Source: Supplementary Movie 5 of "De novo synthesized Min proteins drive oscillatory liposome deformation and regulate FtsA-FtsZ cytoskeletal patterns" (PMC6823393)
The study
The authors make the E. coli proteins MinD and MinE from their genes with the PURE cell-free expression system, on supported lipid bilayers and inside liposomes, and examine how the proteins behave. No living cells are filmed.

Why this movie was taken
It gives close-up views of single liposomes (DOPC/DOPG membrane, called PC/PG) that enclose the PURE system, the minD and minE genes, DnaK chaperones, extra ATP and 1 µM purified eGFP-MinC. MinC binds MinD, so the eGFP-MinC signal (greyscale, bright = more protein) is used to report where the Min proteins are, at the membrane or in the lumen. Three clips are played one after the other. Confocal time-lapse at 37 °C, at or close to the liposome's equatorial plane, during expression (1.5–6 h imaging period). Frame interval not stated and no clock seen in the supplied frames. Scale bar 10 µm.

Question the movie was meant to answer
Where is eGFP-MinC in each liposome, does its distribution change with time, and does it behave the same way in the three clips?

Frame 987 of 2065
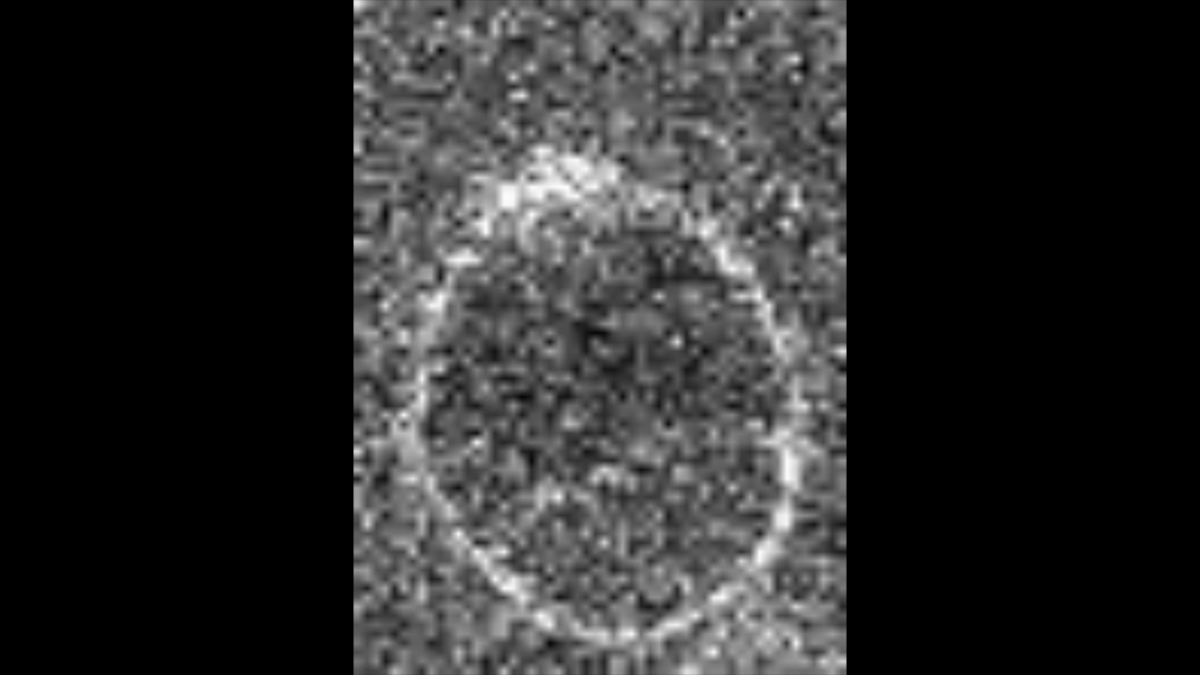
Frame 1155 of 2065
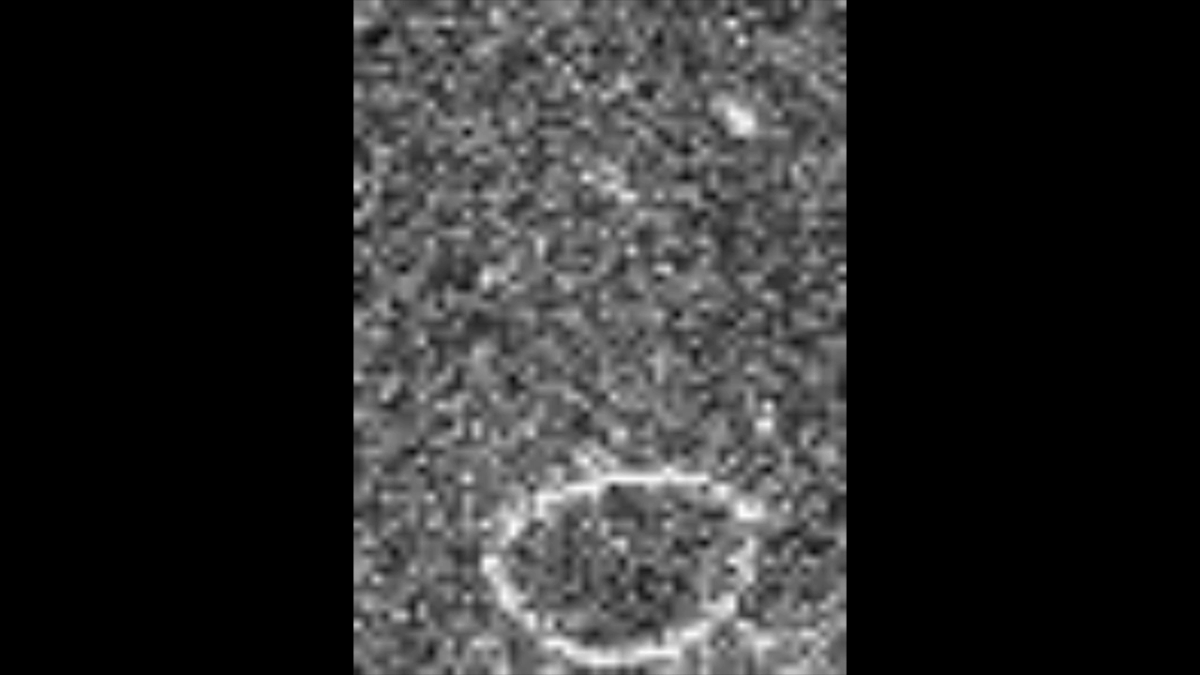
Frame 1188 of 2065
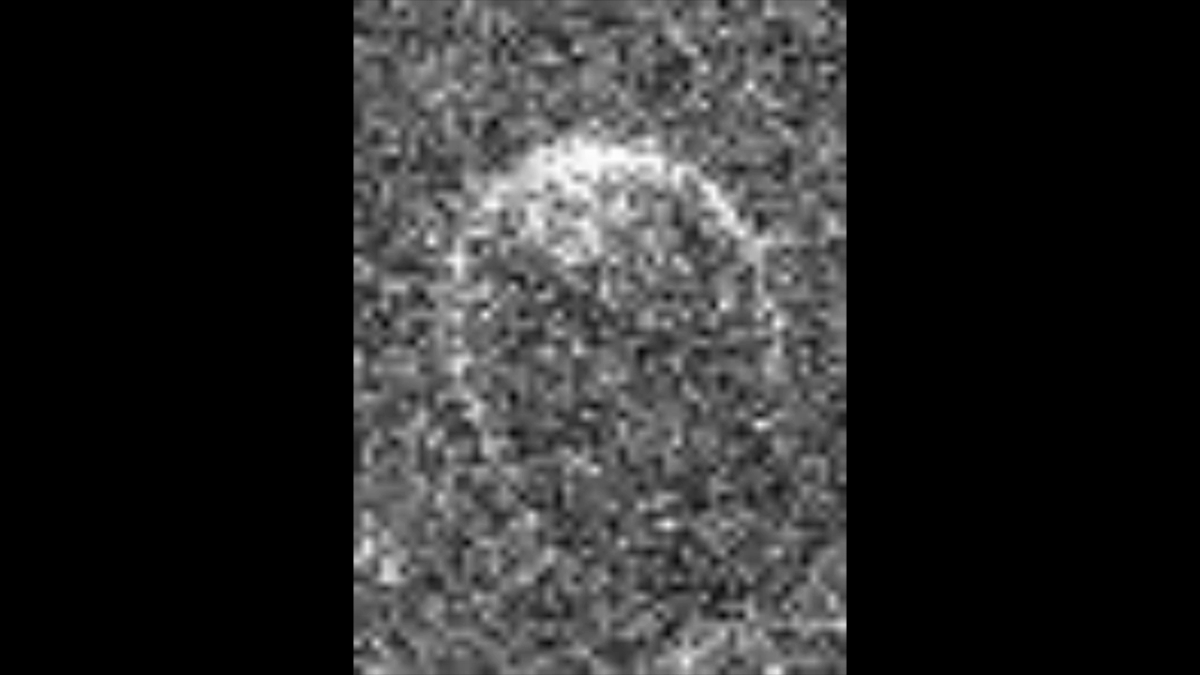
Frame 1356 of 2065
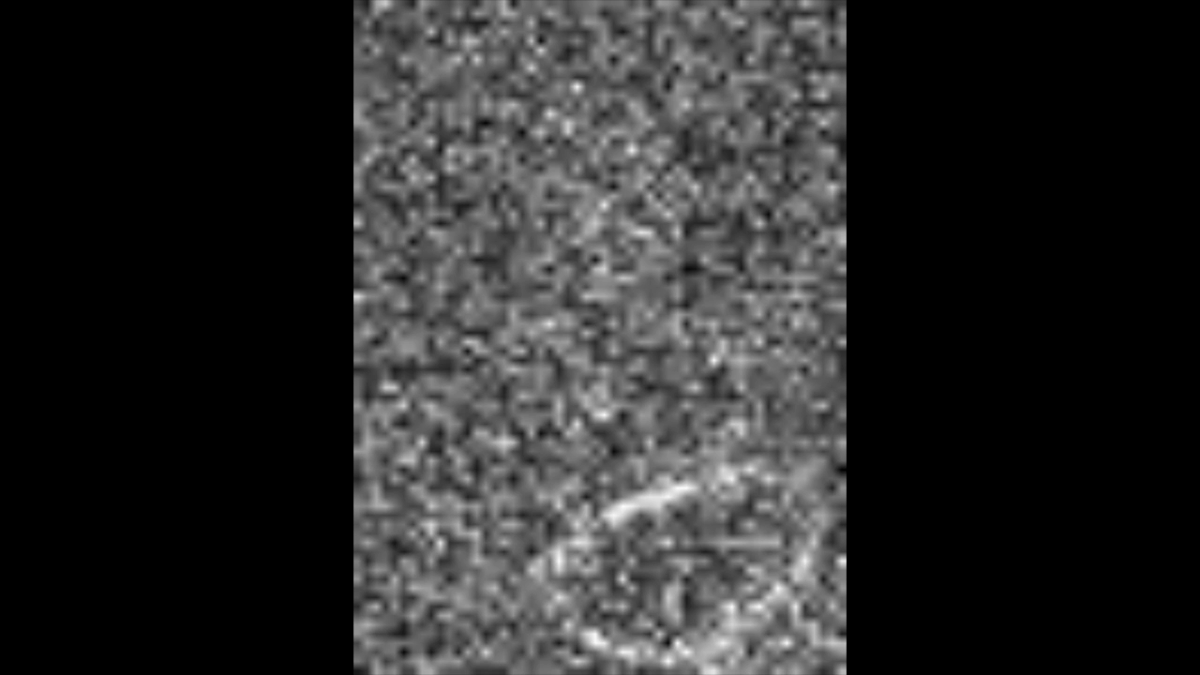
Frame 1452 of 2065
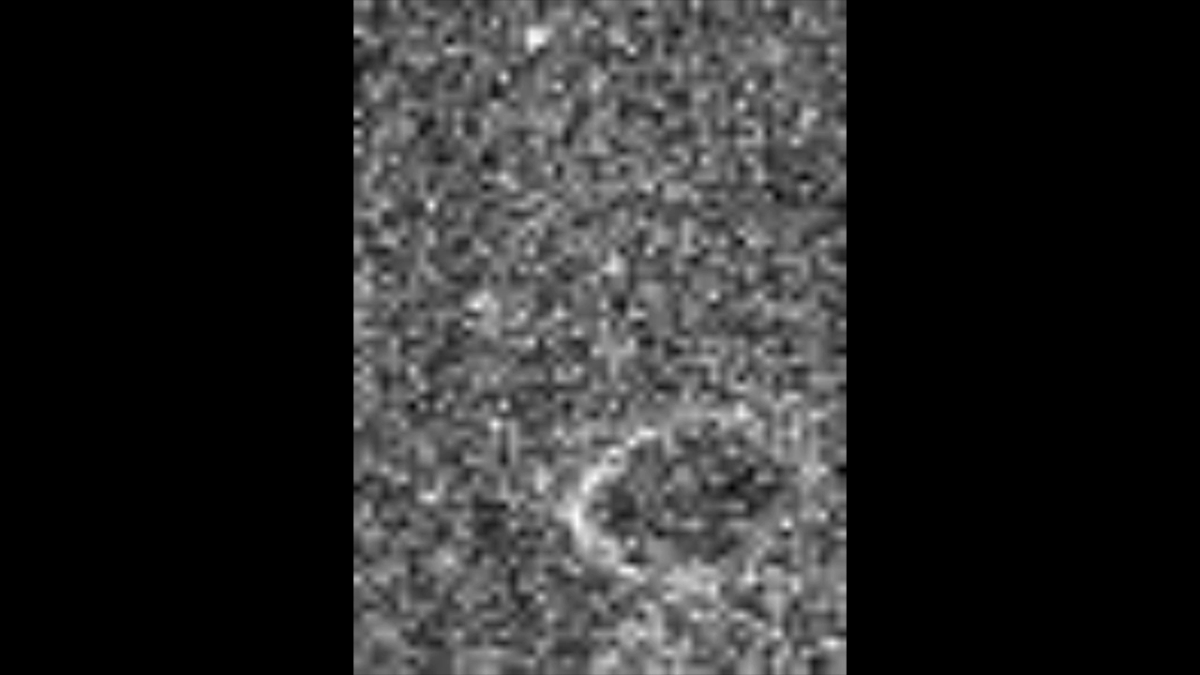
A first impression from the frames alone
The period roughly doubles when pulsing changes to end-to-end switching. Seen in the notes: joint rims return every 44–48 movie frames (881, 925, 973), while the lower-lobe outline later returns every 104–112 frames, with no faster cycle between. Half of the later period (52–56 frames) is close to one pulse. Inference: each release and rebinding round may take nearly the same time in both modes, with rebinding now alternating between two sites, as in a subharmonic or symmetry-breaking transition. A rising MinE:MinD ratio or slower kinetics could lengthen the period independently, and the ratio is not exactly two.

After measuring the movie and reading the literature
Min oscillation slows about twofold on becoming polar
In one liposome a bacterial protein that binds and leaves the whole membrane about every 19 s later shuttles between two ends about every 43 s; across three liposomes that changed mode, two slowed about twofold and one about fourfold, so twofold is not a rule.

What cannot be tested comes first: protein levels, the third dimension and a simulation are unavailable, and only one liposome here switches to end-to-end cycling. The cause stays open.

What is seen is clear. After removing duplicate frames, protein leaves the lumen and lights up the rim at acquisitions 5, 27, 36, 46, 67, 88, 110 and 132. The intervals are 22, 9, 10, 21, 21, 22 and 22. An automatic detector finds the same events within one acquisition, and the lower outline independently returns every 21-23 acquisitions. Matching to the paper's trace gives 2.0 s per acquisition, so ~19 s becomes ~43 s.

The first reader missed that the clip opens with a slow cycle (frames 777-881). The order is one long, two short, four long, which argues against a one-way change in MinE:MinD ratio or ATP as the only cause.

Does the slow cycle consist of pulses that take turns at two sites? In the first two slow cycles, yes in part: a second lumen fall comes 6-8 acquisitions after rim binding, as the cap captures released protein. In the next three cycles this is not detected reliably. A half-period lumen signal passed a simple shuffle test but not a test against autocorrelated noise (p = 0.086), so I do not claim it. The two halves are also unequal. Counting cap captures, intermediate intervals of 6-16 appear, so the rhythm is not strictly two-valued.

Other liposomes narrow the claim. Of three that changed mode, all slowed: two about twofold (this one, and pulsing-to-circling in Movie 6, 11 to 20-21.5 acquisitions) and one about fourfold. Only this one returned from slow to fast. Liposomes that only pulse show no doubling. A polar mode with its own slower period is the simplest account (about 60%), and a fixed factor of two is not needed. The lower lobe is a closed outline with a septum, so an attached or enclosed vesicle may set the poles; this is inference from one plane.

The paper plots the change without naming it: Fig. 3c,d shows fast stripes and then slow alternation, and Fig. 4a shows slowing at other switches. By timing, Fig. 3 starts ~52 s into this clip and leaves out the first slow cycle. Supplementary Figs 8 and 9 do not label such a switch.

The nearest known work is PMC6667215, where droplets go from pulsing to pole-to-pole with matching theory. What is left is a measured period change inside one liposome, with one slow cycle before the fast ones: a modest new case of known behaviour.

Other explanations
1) The reader's idea, release and rebinding alternating between two sites. For: in the first 2 of 5 completed slow cycles there are two lumen falls per cycle (5 and 11; 46 and 53-54), the second being capture by the cap, 6-8 acquisitions after the first, near one pulse. Against: a second fall is not detected consistently in the next 3; the half-period lumen component fails an autocorrelated-noise test (p = 0.086); in the two early cycles the two parts are 6+16 and 8+13, not equal; circling in Movie 6 is ~1.9x with little lumen cycle and the uncategorized case ~4x. About 27%, mainly for the transition cycles.

2) One-way change of MinE:MinD ratio, ATP or kinetics as the sole cause. Against: order long, short, short, long; pulsers without a mode change keep their interval (clip 1 at 9-10). It may still bias which mode is stable. About 7%.

3) Two neighbouring vesicles, each with its own oscillator. For: own septum, separate lumen. Against: 5 of 5 lower-outline episodes alternate with cap episodes; upper lumen stays depleted while only the lower outline is bright (acq 17-21), suggesting a shared pool. About 5%.

4) Timing artefact. Against: regular duplicates; linear calibration over both modes. About 1%.

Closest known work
Nearest: PMC6667215 (opened, passages). Droplets; pulsing becomes pole-to-pole and then travelling, reproduced in simulation, with l=0/l=1 stability analysis. Same: pulsing to end-to-end. Left as new: the within-vesicle period change (plotted but not stated in the source paper) and one slow cycle before the fast ones. I read passages, not its Fig. 9 image, which may itself show a period change.
PMC9177070 (opened, passages): mode selection and hysteresis; travelling 93 s, standing 54 s. Same: period depends on mode. Different: population means, other modes.
PMC8175580 (opened, passages): homogeneous blinking, antiphase membrane coupling, multistability, intermittency. Different: flat chambers.
PMC9569390 (opened, passages): departures from spherical symmetry favour pole-to-pole in vesicles. Relevant to the lobe.
PMC13116265 (opened, passages): periods not correlated with droplet size.
Purified-protein giant-liposome study (source reference 21): not found in the searches, not opened.

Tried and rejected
One-way period lengthening: rejected by interval order. Splices or duplicates: regular duplicates only. Background drift: 96.8 to 98.5. General factor of two: fails in 1 of 3 switching liposomes. Half-period lumen component in the steady polar phase: p = 0.013 by shuffling but 0.086 against autocorrelated noise; claim dropped. 'No intermediate intervals': narrowed, since cap captures give 6-16. Rim-rise detector: noisy, 17 events. Movie 4 circling liposome: saturated kymograph, broad autocorrelation peak near 41 acquisitions, under two cycles, not used. Movie 4 small left liposome: noisy, irregular falls, not used; Movie 4 lower-left and middle pulsers show intervals ~15-17 and ~9-11. Figure times read by eye.

